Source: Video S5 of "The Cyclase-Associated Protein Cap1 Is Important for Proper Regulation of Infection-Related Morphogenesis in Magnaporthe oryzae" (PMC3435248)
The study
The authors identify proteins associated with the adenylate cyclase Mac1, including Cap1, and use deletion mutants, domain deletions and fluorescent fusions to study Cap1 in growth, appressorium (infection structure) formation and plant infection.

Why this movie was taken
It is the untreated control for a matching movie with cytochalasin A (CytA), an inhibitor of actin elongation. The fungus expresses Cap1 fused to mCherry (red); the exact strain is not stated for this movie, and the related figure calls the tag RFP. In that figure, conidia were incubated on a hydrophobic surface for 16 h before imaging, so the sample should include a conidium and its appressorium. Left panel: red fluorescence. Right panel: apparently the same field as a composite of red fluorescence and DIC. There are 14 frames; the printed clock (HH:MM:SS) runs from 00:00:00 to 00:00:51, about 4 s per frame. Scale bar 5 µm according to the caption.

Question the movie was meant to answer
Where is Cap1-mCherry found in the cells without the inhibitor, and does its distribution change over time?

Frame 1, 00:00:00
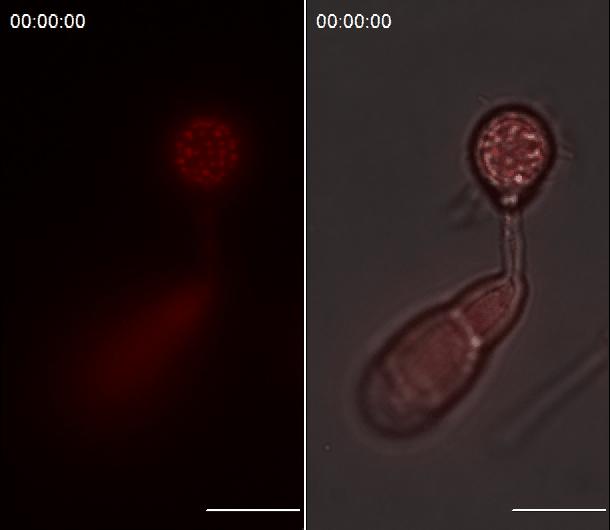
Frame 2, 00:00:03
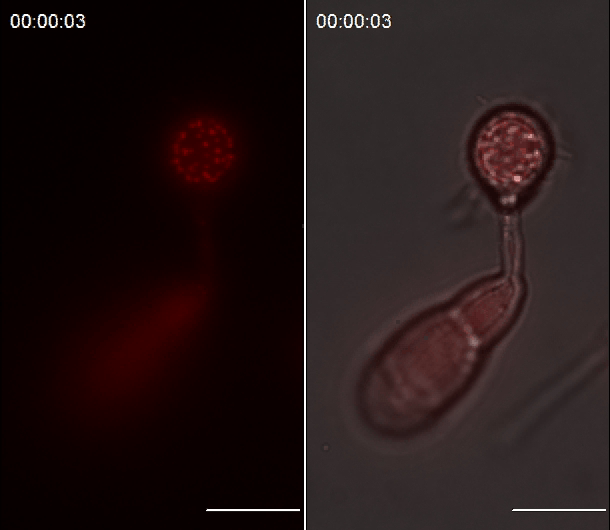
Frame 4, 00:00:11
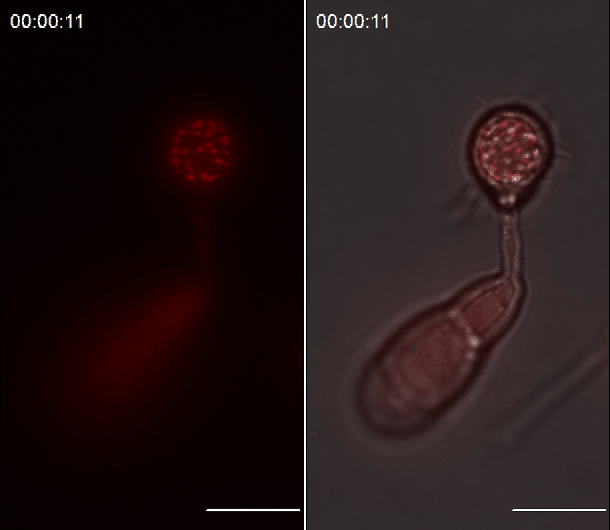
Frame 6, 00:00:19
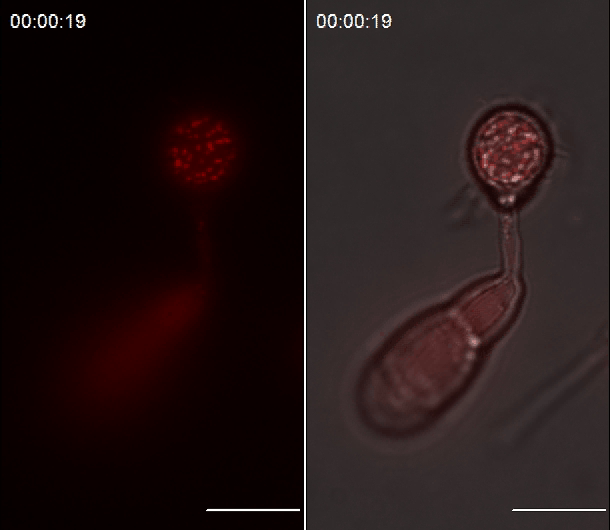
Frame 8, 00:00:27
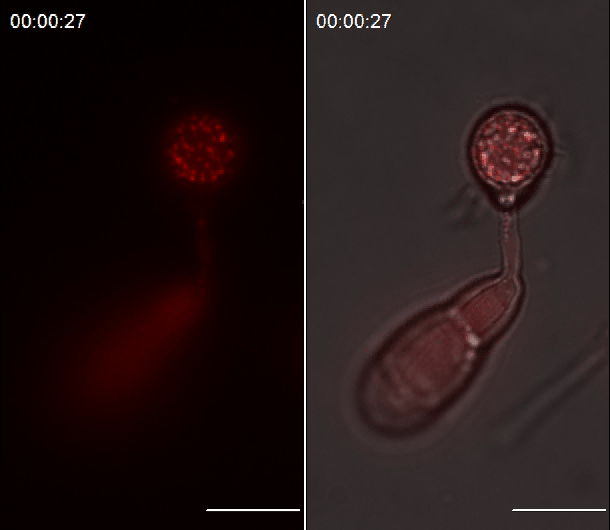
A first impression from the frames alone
Cap1 patches are replaced within seconds in a walled, presumably turgid appressorium. The frames show a lasting population of Cap1-mCherry puncta whose layout is mostly replaced over 12-20 s, while refractile granules rearrange more slowly. Bulk cytoplasmic flow therefore does not explain the change. This pace resembles endocytic actin patches in other fungi. In yeast, higher turgor makes actin more necessary for membrane invagination, so a mature appressorium might be expected to have slow or stalled patches. The unusual possibility is that this cell keeps fast cortical actin turnover while pressurised, perhaps helped by Cap1 recycling actin. Turgor, actin content and endocytosis were not measured here, and focus drift removes some spots artificially.

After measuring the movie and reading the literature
Cap1 spots in blast infection cell reshuffle quickly
In one walled infection cell of the rice blast fungus, the layout of bright Cap1 spots is lost within about 12 to 16 seconds while granules in the same cell rearrange much more slowly; this fits ordinary actin-patch turnover, but turnover was not separated from movement of single spots and the cell's pressure is unknown.

What the turgor claim needs is missing: no pressure measurement, age series, osmotic test, actin or endocytic marker, cap1 mutant or faster sampling. Everything below rests on one appressorium over 51 s.

The infection cell is studded with about thirty Cap1-mCherry spots, denser at its rim. The first reader said their layout is mostly replaced in 12-20 s while granules move more slowly. For the layout that is right. After each channel was registered separately, red correlation fell from 0.64 at 4 s to 0.27 at 12 s and 0.18 at 16 s, against a rotated null of 0.14. DIC granules in the same area stayed at 0.93, 0.86 and 0.82. The fitted time constant, about 6 s, is near the sampling limit.

Focus does drift, and frame 11 is an excursion: spots blur while the conidium sharpens and DIC is unaffected. But pairs with similar focus decay as fast as the others, and 4 of 4 focus-matched pairs at least four frames apart are at the null. The focus index is crude.

Turnover and movement of single spots are not separated. Of 141 linked tracks, 16 last seven or more frames, one bright site is bright again in frames 12-14, and a local template search had too little power to decide.

What are the spots? Two of two CytA-treated appressoria in S4 have little punctate contrast. In one untreated hypha (S3) subapical spots change in seconds, though its tip pattern is slower, 0.44 at 12 s. In Aspergillus, actin patches last 13-14 s and loss of the Cap1 orthologue doubles their lifecycle. Routine turnover of actin-dependent patches is the simplest reading; endocytosis is inferred. Against equating them with F-actin, the paper reports that Cap1 and LifeAct mostly do not coincide.

Maturity is unclear too: spots cover face and rim, unlike Fig 7A at 14 h and S1, but Figs 9 and 11 show spread spots at 16 h. From search abstracts only, yeasts run patches against turgor, so stalled patches were not a firm expectation.

The source paper shows a still of this very cell; I found no turnover rate in the passages read, and the later Methods were not read. Nor did I find an appressorial patch lifetime in the M. oryzae passages read. What is left as new is one rough number for a known behaviour. The scale bar is probably 10 um, not 5 (inference).

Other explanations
A. Focus drift through a stable 3D array: real contribution (frames 3, 10, 11), unlikely as the main cause. For: focus index climbs 1.56 to 2.55 then falls to 1.90; bright-site traces overlap focus changes. Against: focus-matched pairs do not recover. The index is crude, from the conidium, in one file. About 12%.

B. Long-lived Cap1 particles that move laterally. For: 16 of 141 tracks last 7 or more frames, and 4 s sampling allows it. Against, weakly: local 13-px templates searched over +-7 px exceed the 95% null in only 19% (4 s), 5% (8 s), 0% (12 s). That test has little power: its null reaches r~0.9 and it misses most of the 4 s persistence that whole-field correlation sees; it shows only that neighbourhoods do not move as units. About 15%, and it may coexist with turnover.

C. Granule autofluorescence or bulk streaming: red-DIC correlation -0.10 to 0.26 in a frame, DIC persists. About 2%.

D. Codec or display artefact: flat blocks are visible in the red disc, but left and composite red agree (r~0.98; same recording, so only partly independent) and bright spots change gradually. About 1%.

E. Special claim, fast turnover DESPITE high turgor: untested, 0 of 1 cells with any pressure measurement. Maturity is also uncertain: puncta cover face and rim, unlike the central clusters in Fig 7A 14 h and S1, yet 16 h appressoria in Figs 9 and 11 also show spread spots and focal plane affects this. So immaturity is not shown either.

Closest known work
NEAREST, opened: PMC12422587 (passages): A. nidulans hyphal F-actin patches last 13-14 s (Lifeact, ArpC1), cofilin 20 s; deleting Srv2/CAP doubles patch lifecycle. Same kind of structure, time scale and protein family; differs in species, cell type, marker and true lifetime tracking. Left as new: only a rough layout-memory time for Cap1 spots in one M. oryzae appressorium.
PMC3435248 (opened): same movie and protein; patches, CytA sensitivity and a still; no rate in passages read.
PMC7098657 (opened, passages): M. oryzae actin and fimbrin patches move in hyphae; fimbrin at the appressorium periphery; no appressorial patch lifetime in passages read.
PMC5466339 (opened, passages): capping protein in hyphal patches and at the appressorial actin ring; no appressorial patch lifetime in passages read.
PMC8659611 (opened, passages): Pal1/Sla1 endocytic puncta, FM4-64 uptake in hyphae, appressorial turgor; no patch dynamics in passages read.
PMC6977972 (search abstract only): ~20 s patch lifetimes in fission yeast, with actin working against high turgor.
PMC9045820 (search abstract only): yeast endocytic actin adapts to raised membrane tension.

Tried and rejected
Phase correlation on the whole red panel (unstable; replaced by disc-edge fitting). Frame 11 as biological dispersal (rejected: conidium sharpest there, DIC unchanged). Spots as granules (low red-DIC correlation). S1 as a repeat (z-series). Track lengths as lifetimes (16 of 141 reach 7 frames, but chance matching is ~0.27; not used). Local template search as proof against motion (too little power). S3 hyphal tip (0.58 at 4 s, 0.44 at 12 s) as a match: it is slower than this cell, perhaps from static collar background, so only the subapex resembles it. CytA hypha S2 (0.77 at 4 s, 0.48 at 16 s) has the same problem and is weak. No rotated null was made for S2 or S3.

